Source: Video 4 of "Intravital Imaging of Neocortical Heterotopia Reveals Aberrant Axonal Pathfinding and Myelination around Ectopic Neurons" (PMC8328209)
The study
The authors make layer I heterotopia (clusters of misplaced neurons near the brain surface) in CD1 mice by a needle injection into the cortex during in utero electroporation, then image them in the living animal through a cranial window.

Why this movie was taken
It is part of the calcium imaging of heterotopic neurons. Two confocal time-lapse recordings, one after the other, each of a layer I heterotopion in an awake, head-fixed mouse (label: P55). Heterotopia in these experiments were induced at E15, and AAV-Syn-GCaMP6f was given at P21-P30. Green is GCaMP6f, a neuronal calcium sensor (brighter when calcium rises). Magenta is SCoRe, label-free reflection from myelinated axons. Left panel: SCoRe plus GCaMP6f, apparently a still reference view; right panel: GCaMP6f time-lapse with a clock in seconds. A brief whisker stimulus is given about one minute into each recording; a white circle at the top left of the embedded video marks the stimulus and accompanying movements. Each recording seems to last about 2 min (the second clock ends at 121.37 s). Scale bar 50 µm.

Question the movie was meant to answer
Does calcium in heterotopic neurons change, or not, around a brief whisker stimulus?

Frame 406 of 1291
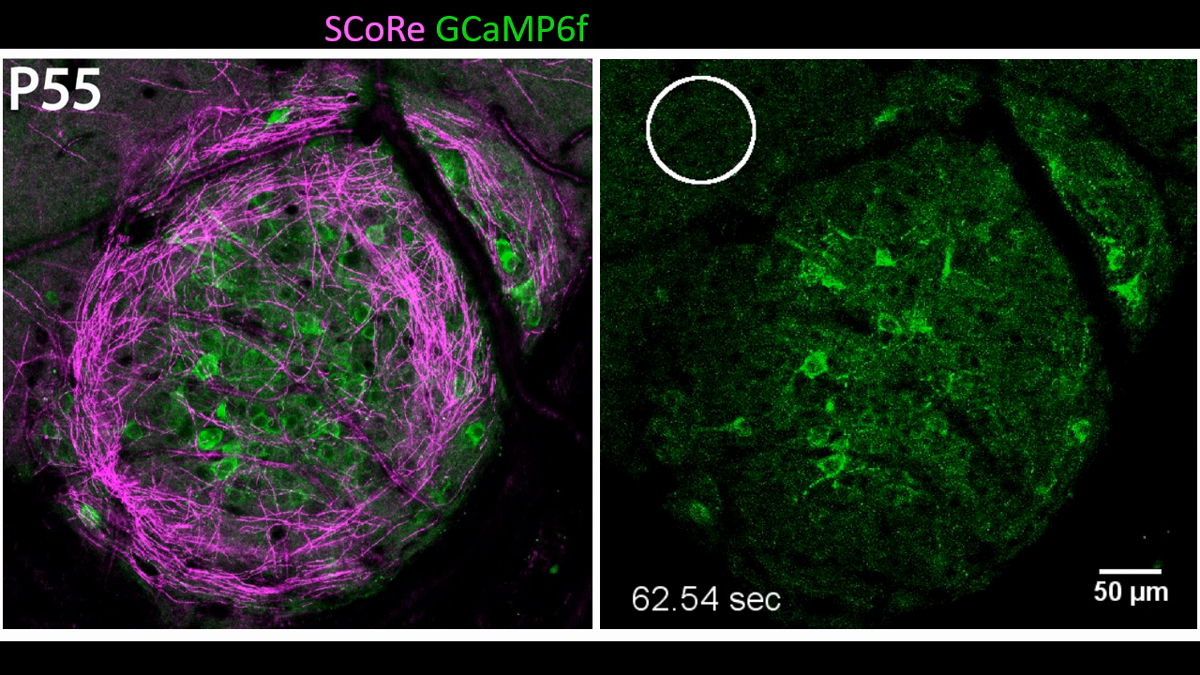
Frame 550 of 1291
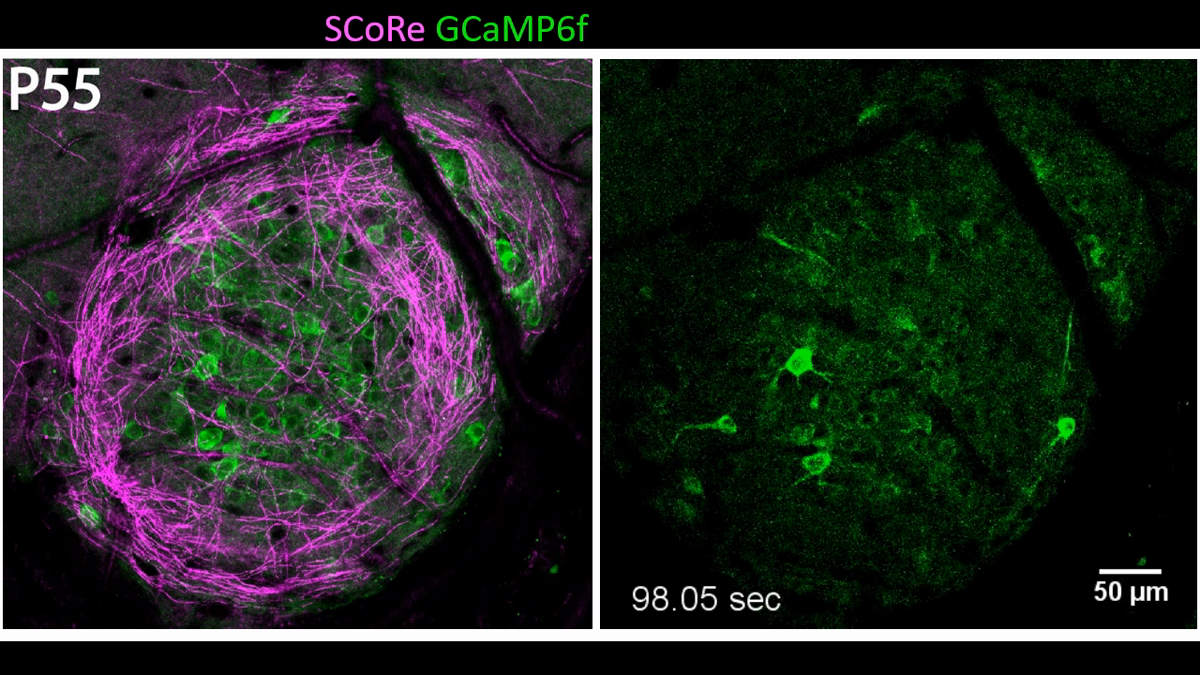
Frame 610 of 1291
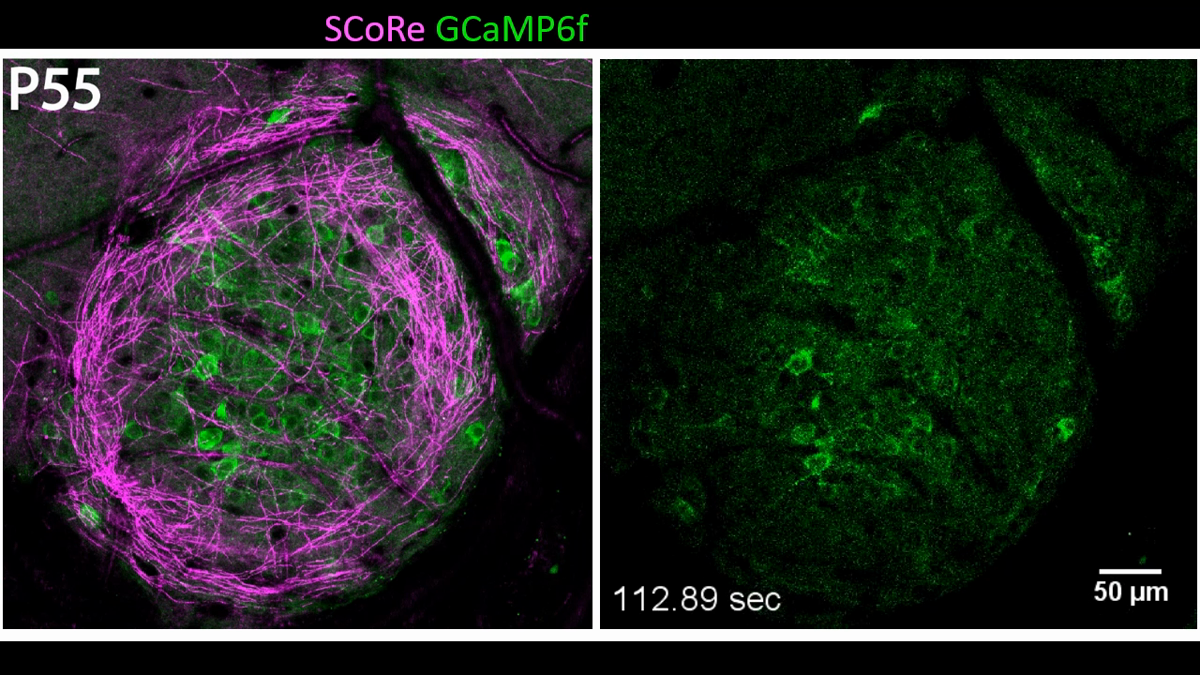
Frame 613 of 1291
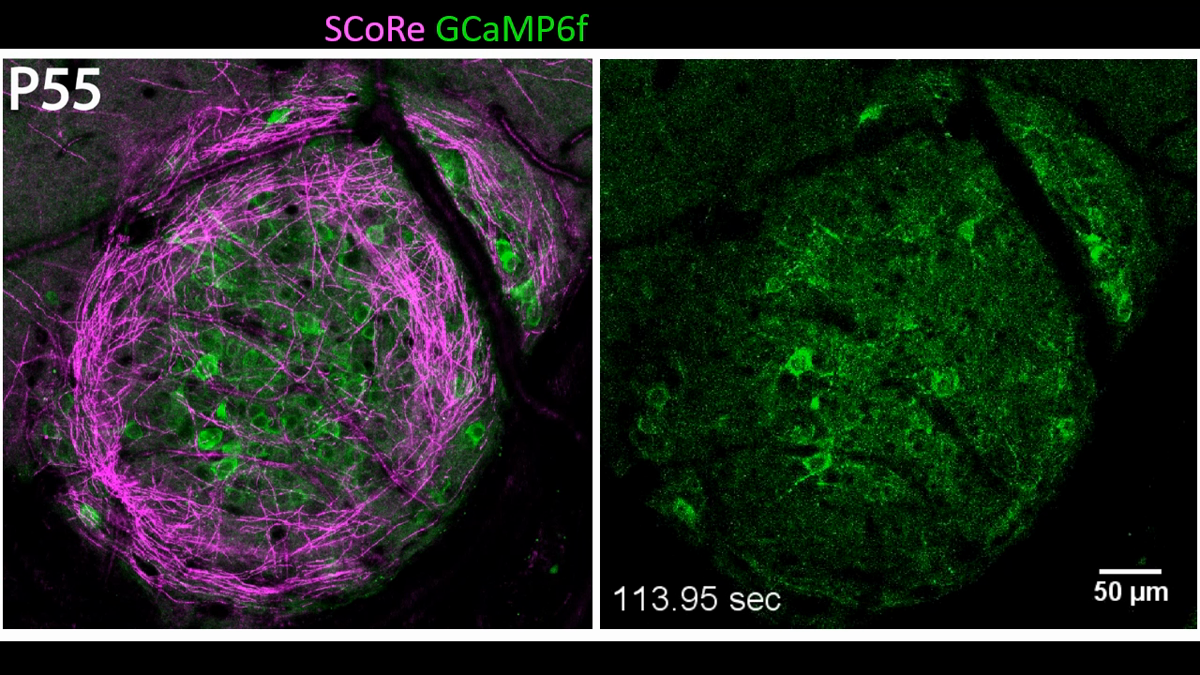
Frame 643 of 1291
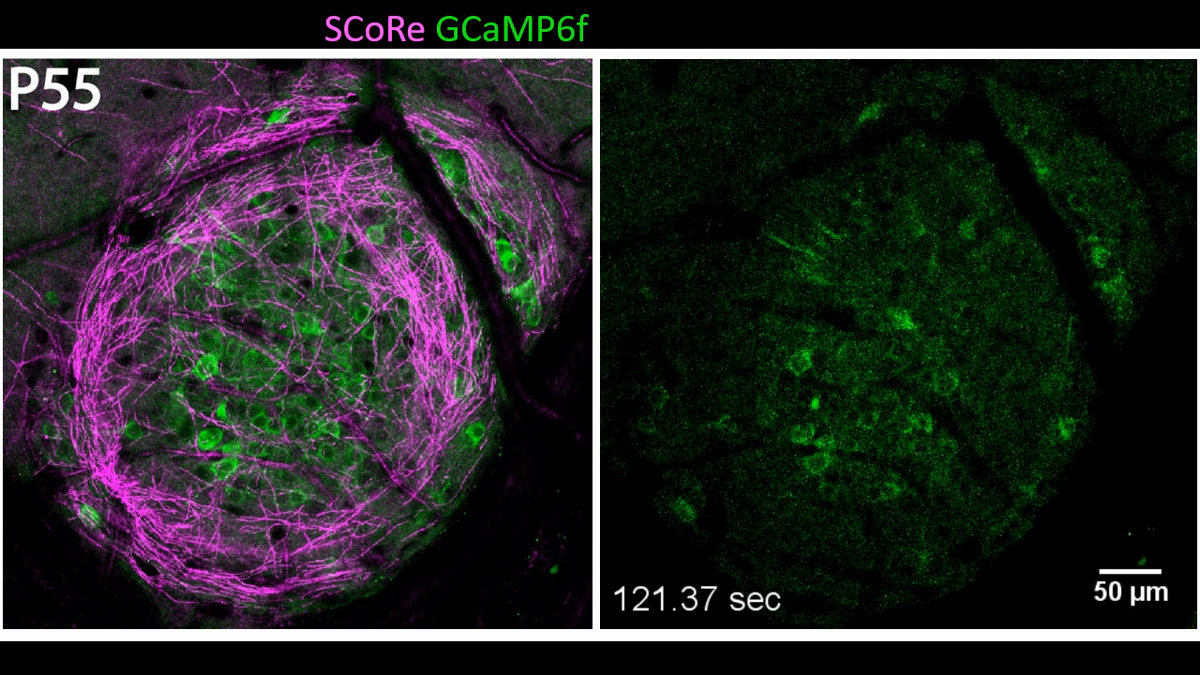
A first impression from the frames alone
The long calcium rise tracks the movement period, not the one-second touch. Seen: the stimulus label lasts about 1 to 1.5 s, but the empty mark lasts to about 87 s in the first heterotopion and about 75 s in the second. In the second, the neuropil holds a plateau to about 74 s and drops sharply as the mark ends. In the first, it comes in waves, has fallen substantially by 80 s, shows smaller lifts near 83 and 88 s, and settles only by about 92 s. So the cluster with the longer mark has the longer elevated period. Known: running and whisking raise activity in normal barrel cortex without touch. Inference: a brief touch-locked onset may be followed by a longer arousal or motor component that reaches these misplaced neurons. With only two trials this is suggestive, and the fall before 80 s in the first does not fit perfectly.

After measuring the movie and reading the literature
Long calcium rise does not clearly track movement
After a brief whisker touch, misplaced neurons near the mouse brain surface stay active for many seconds, but the typical length was alike in two recordings whose marked stimulus-and-movement periods differed two-fold, so a link to movement is not shown.

The first reader proposed that the long calcium rise in these misplaced neurons lasts as long as the animal moves, and not as long as the touch. The tests that would settle this cannot be run here: there are only two stimulus recordings, no sham, no whisker, running or pupil record, and no stimulated normal cortex. The tests that can be run do not support a movement clock.

The description mostly holds. The stimulus label lasts 1-2 s; the circle ends near 87 s and 75 s. The rise far outlasts the label in 2 of 2 recordings: 65 of 70 and 58 of 80 ROIs respond, against 2-25 and 1-11 in sham windows. Neuropil comes in waves in the first recording and as a plateau in the second; that plateau starts to drop as the mark ends, with a slow tail.

Durations do not follow the marks. Marks last 27 and 14 s, but the median ROI falls below half its peak at 14.6 and 14.8 s, and below a quarter at 19.0 and 18.5 s. Neuropil gives the same answer at three fractions of peak. A fixed threshold, and the slowest quarter of ROIs, do favour the reader.

Tissue sliding in the image gives a movement proxy, checked with injected shifts. In the first recording, 61 of 70 ROIs are active before any detectable sliding, which begins about 7 s after the touch and is greatest when calcium has fallen. In the second, sliding and calcium start in the same sample and only 5 of 80 ROIs are earlier, so the dissociation at onset is 1 of 2. There, 51 of 58 responders stay raised after the mark ends. Correlations of calcium with sliding have opposite signs and neither differs from circular shifts. The circle ends with the sliding in both, so it may not be independent of it.

The rise is not a motion artefact at its onset in the first recording, though focus may distort later amplitudes. Video 3, without stimulus, shows neither sliding nor large field-mean rises; it cannot test the response.

My reading is a touch or startle that opens a longer active state, with movement accompanying part of it. What is seen is duration and timing; arousal, motor input and pathway are untested. The paper says the mice were startled, labels 'accompanying movements', and plots these long responses in Fig. 8f. Sustained running and touch signals are known in normal barrel cortex (PMC6565743). Only the timing comparison is left as new, and it is weak.

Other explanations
1. Movement sets the duration (reader's title). About 0.2. For: in Ex2 motion and calcium start in the same sample and the plateau ends within about 1 s of the last motion; in Ex1 21 of 65 responders outlast the mark at 25% of peak and all settles about 4 s after it; running gives seconds-long calcium rises in normal barrel cortex. Against: median ROI durations equal (14.6 vs 14.8 s; 19.0 vs 18.5 s) despite a two-fold mark difference; Ex1 calcium precedes detectable motion by about 7 s and is low when motion is greatest. Whisking or facial movement need not shift the tissue, so early Ex1 movement is not excluded.
2. Prolonged touch-evoked or recurrent activity without arousal. About 0.2. For: time-locked onset; three brief spontaneous population events without motion in Ex1. Against: those last 1-2 s; none met the same 30% rule in Ex2.
3. Motion or focus artefact. About 0.05. For: pattern correlation falls from 0.88 to 0.77 and 0.68 during the mark; Ex1 ends 15 px displaced and its late baseline is about 10% lower. Against: Ex1 rise in still tissue; saturation at most 0.22% of pixels; signal just after motion stops matches that during it. Amplitudes at 70-86 s may still be distorted.
Separate caution: the circle ends within 1 s of the end of image motion in 2 of 2 recordings, so it may have been drawn from image motion and is not independent evidence (inference).

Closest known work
Nearest: PMC8328209 (source, opened): same recordings and plotted long responses; duration not related to movement.
PMC6565743 (opened): in normal barrel cortex, L2/3 and L5 calcium rises with running and whisking without touch; about a third of neurons rise at run onset, lasting several seconds; L2/3 touch responses are sustained. Same: sustained movement- and touch-related calcium. Differs: normal cortex, movement measured, no startle.
PMC5883328 (opened): running hyperpolarises barrel cortex and depolarises limb sensorimotor and auditory cortex in voltage imaging; a warning against assuming the sign of arousal effects.
PMC9010417 (abstract opening only): locomotion and evoked haemodynamics.
Searches gave no other in vivo calcium study of heterotopic neurons. Left as new: only the timing comparison of calcium and tissue motion, in two recordings.

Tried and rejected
Brain motion as cause of the Ex1 onset: rejected (at most 0.14 px); not excluded by timing in Ex2, where both begin in one sample. Anti-correlation of calcium and motion in Ex1: not kept as evidence, since circular shifts give as large an r in 34%. Saturation: negligible. Local source or spread: quadrants rise together at this sampling. Strip jitter: false jumps at 92-111 s in Ex1, not used there. First Video 3 measurement included borders and clock text; redone with an injected shift recovered. Decoding keeps every third frame, about 0.74 s. ROIs are automatic 6-px discs that mix somata with nearby neuropil and are not independent.

